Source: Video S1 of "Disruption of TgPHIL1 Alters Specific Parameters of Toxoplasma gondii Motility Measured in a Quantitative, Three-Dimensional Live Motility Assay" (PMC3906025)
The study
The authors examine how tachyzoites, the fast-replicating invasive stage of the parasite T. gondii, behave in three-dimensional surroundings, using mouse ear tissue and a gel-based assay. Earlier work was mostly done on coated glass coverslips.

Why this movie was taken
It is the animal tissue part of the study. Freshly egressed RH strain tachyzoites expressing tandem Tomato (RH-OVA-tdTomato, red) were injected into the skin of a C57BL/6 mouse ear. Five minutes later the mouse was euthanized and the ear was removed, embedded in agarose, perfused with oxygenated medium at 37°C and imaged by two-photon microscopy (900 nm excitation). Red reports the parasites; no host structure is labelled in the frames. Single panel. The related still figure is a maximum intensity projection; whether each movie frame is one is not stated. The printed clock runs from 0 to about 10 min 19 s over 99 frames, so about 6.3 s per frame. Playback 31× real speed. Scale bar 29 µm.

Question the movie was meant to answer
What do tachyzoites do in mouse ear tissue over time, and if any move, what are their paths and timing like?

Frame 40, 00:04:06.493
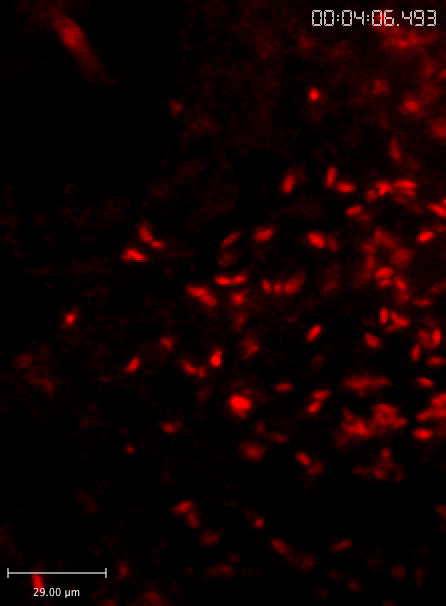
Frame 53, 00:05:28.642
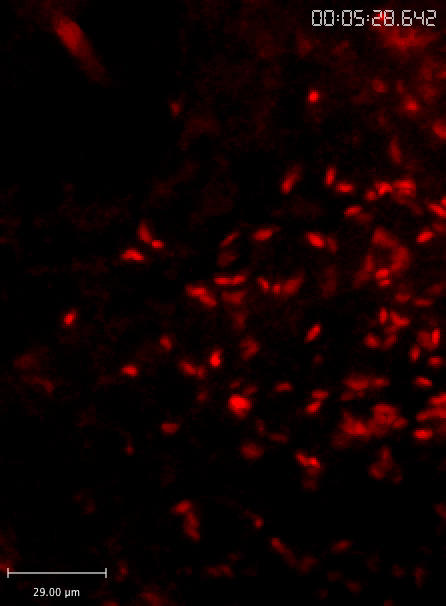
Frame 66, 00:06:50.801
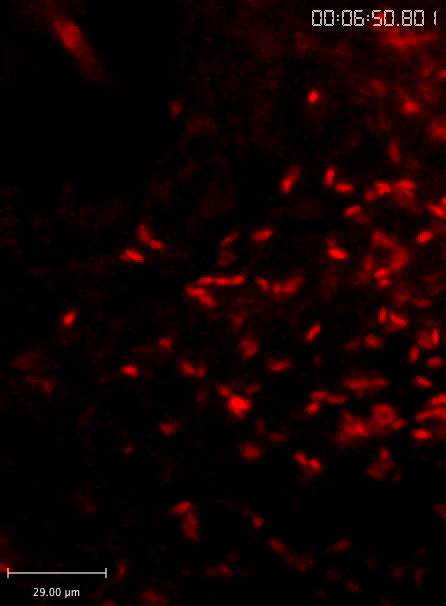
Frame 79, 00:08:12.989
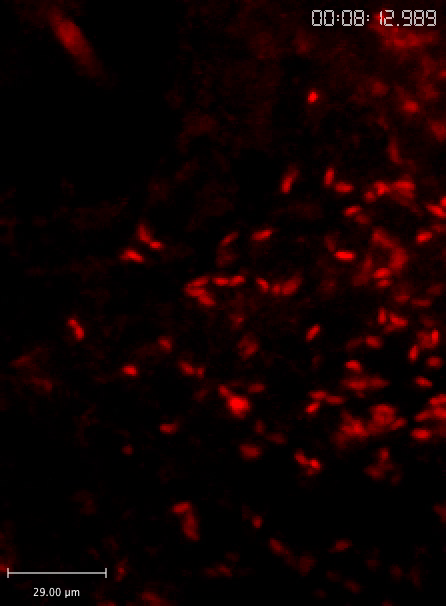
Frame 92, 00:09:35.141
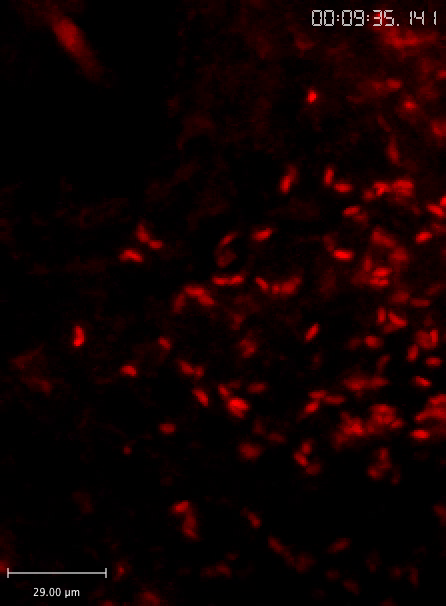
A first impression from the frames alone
One tachyzoite crosses about 50 µm on an almost straight line, keeping its heading through a 1.5 min pause. The cell pivots at 5:54 and runs about 19 µm. It advances a little more, hovers and reorients until about 8:00, then sprints and stops by 8:25. Its stops and in-run sightings lie close to one line, so net displacement (roughly 50 µm, about ten body lengths) is almost as large as the summed path. The notes describe the bouts separately and do not point out that they join into one straight transit. Coated glass typically gives circular or helical gliding. A straight path that survives a pause with reorientation suggests either a physical track, such as a fibre, matrix gap or vessel wall, or an internal polarity that outlasts the stop. Tight helical turns could be hidden by 6 s sampling. Identity across the fast step near 8:06-8:12 is very likely but not certain.

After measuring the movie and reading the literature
Paused parasite keeps its course through skin
One Toxoplasma parasite crossed about 50 µm of mouse ear tissue in a wavy path around a straight axis and resumed its course after two pauses, but only about half of the paused parasites checked did so.

What could not be tested comes first: no fibre, vessel or depth data are available, so the two proposed causes, a physical track or an internal polarity, cannot be separated. The wider idea that parasites keep their heading through pauses came out mixed: 4 of 8 pausing cells did, 4 turned by about 55-90°.

The single transit is real. A tachyzoite that had not moved for almost six minutes runs 17 µm, stops for about 30 s, makes a short step, stops for about 45 s, then runs about 25 µm and stays put. It ends 49 µm from its start along a 57 µm path, in projection. The three bouts point at -6°, +20° and +1°. Drift is small and neighbours stay still. The one doubtful link, a 12 µm jump between frames 78 and 79, is supported by a smear pointing to the next position and by a continuous kymograph. Its mean speed there, 1.94 µm/s, is close to the mean maximum for this strain, 2.01 µm/s.

The path itself is not straight. It zigzags by 2.4 to 3.6 µm; only its axis is straight. A corkscrew with bursts and pauses is what the source paper describes, and the legend of this movie mentions the pauses. The track is visible, unremarked, in Figure 1A, and RH tracks of this length occur in the paper's gels.

Is there a tissue track? In the denser part of the field, 12 other cells share an east-west axis (order 0.52, p=0.037), and the reported cell travels it against the main direction. But over the whole field 14 cells give p=0.16, one of nine tracking settings loses the effect, the subregion was chosen afterwards, still bodies show no significant alignment, and the paper's boxed cell turned by 91° at its pause. In favour, one neighbour resumed its course within 4° after about four and a half minutes although its body had rotated.

The reported cell does not need a track. Its body stayed within about 30° of the travel axis during both stops, and in gels wild-type tachyzoites already move directionally. Skin structure is thought to shape the paths of malaria sporozoites.

Verdict: confirmed for one cell as a paused corkscrew around a steady axis. It is a new instance of reported behaviour. The cause is untested and guidance is only a weak hint.

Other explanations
1. Intrinsic polarity only. For: body axis held in the dwells of the reported cell; wild-type tracks in gels are directed. Against: the second cell resumed course after its body had rotated; 4 of 8 pausing cells turned. About 0.5.
2. Fibre, gap, vessel or needle-cleft guidance. For: shared axis in the denser part, travelled both ways. Against: not significant over the whole field, fails in one of nine settings, post hoc, still bodies unaligned, no structure imaged. About 0.25.
3. Chance: a cell that turns at random after pauses can resume by luck. For: 4 of 10 pauses led to turns of about 55-90°; this cell was picked for being straight. About 0.2; it can coexist with rival 1.
4. Outward spread or chemical gradient. Most aligned tracks go west, this cell goes east. Below 0.1.
5. Two cells joined at frames 78-79. Against: smear direction, kymograph. About 0.05.
6. Drift or flow. Against: still neighbours and opposite motion at the same time. Below 0.02.
7. Projection hides depth. Not excluded; affects the straightness value.

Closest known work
PMC3906025 (source, opened): nearest. Same cell visible in Fig. 1A; corkscrew, bursts and pauses reported. Left as new: only the heading measurement across minute-scale pauses.
PMC9839348 (eLife 2022, opened): wild-type tachyzoites in a 3D gel move directionally; without TgMIC2 displacement halves at similar path length; attachment ring proposed to constrain direction. Differs: gel, no test of long pauses in the passages read.
PMC3116815 (PLoS Pathog 2011, opened): Plasmodium sporozoites meander in ear skin and move more linearly in tail skin; structural constraints proposed. Differs: another parasite.
PMC9765297 (abstract only): extracellular T. gondii in brain move slowly with low displacement.

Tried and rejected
Literal straight line: rejected, zigzag. Drift or flow: rejected. Still-body alignment as a proxy for matrix direction: no significant order. My first alignment figure (13 tracks, p=0.017) counted one pausing cell twice; with one entry per cell it is 12 cells, p=0.037, and 14 cells over the whole field, p=0.16. Heading persistence as a general property: rejected, 4 of 8 cells. Matrigel movies as a control: too short, and Video S3 is a perspective rendering. Automatic linking joined different cells in some tracks. Literature searches found no report of tachyzoite guidance by skin fibres.

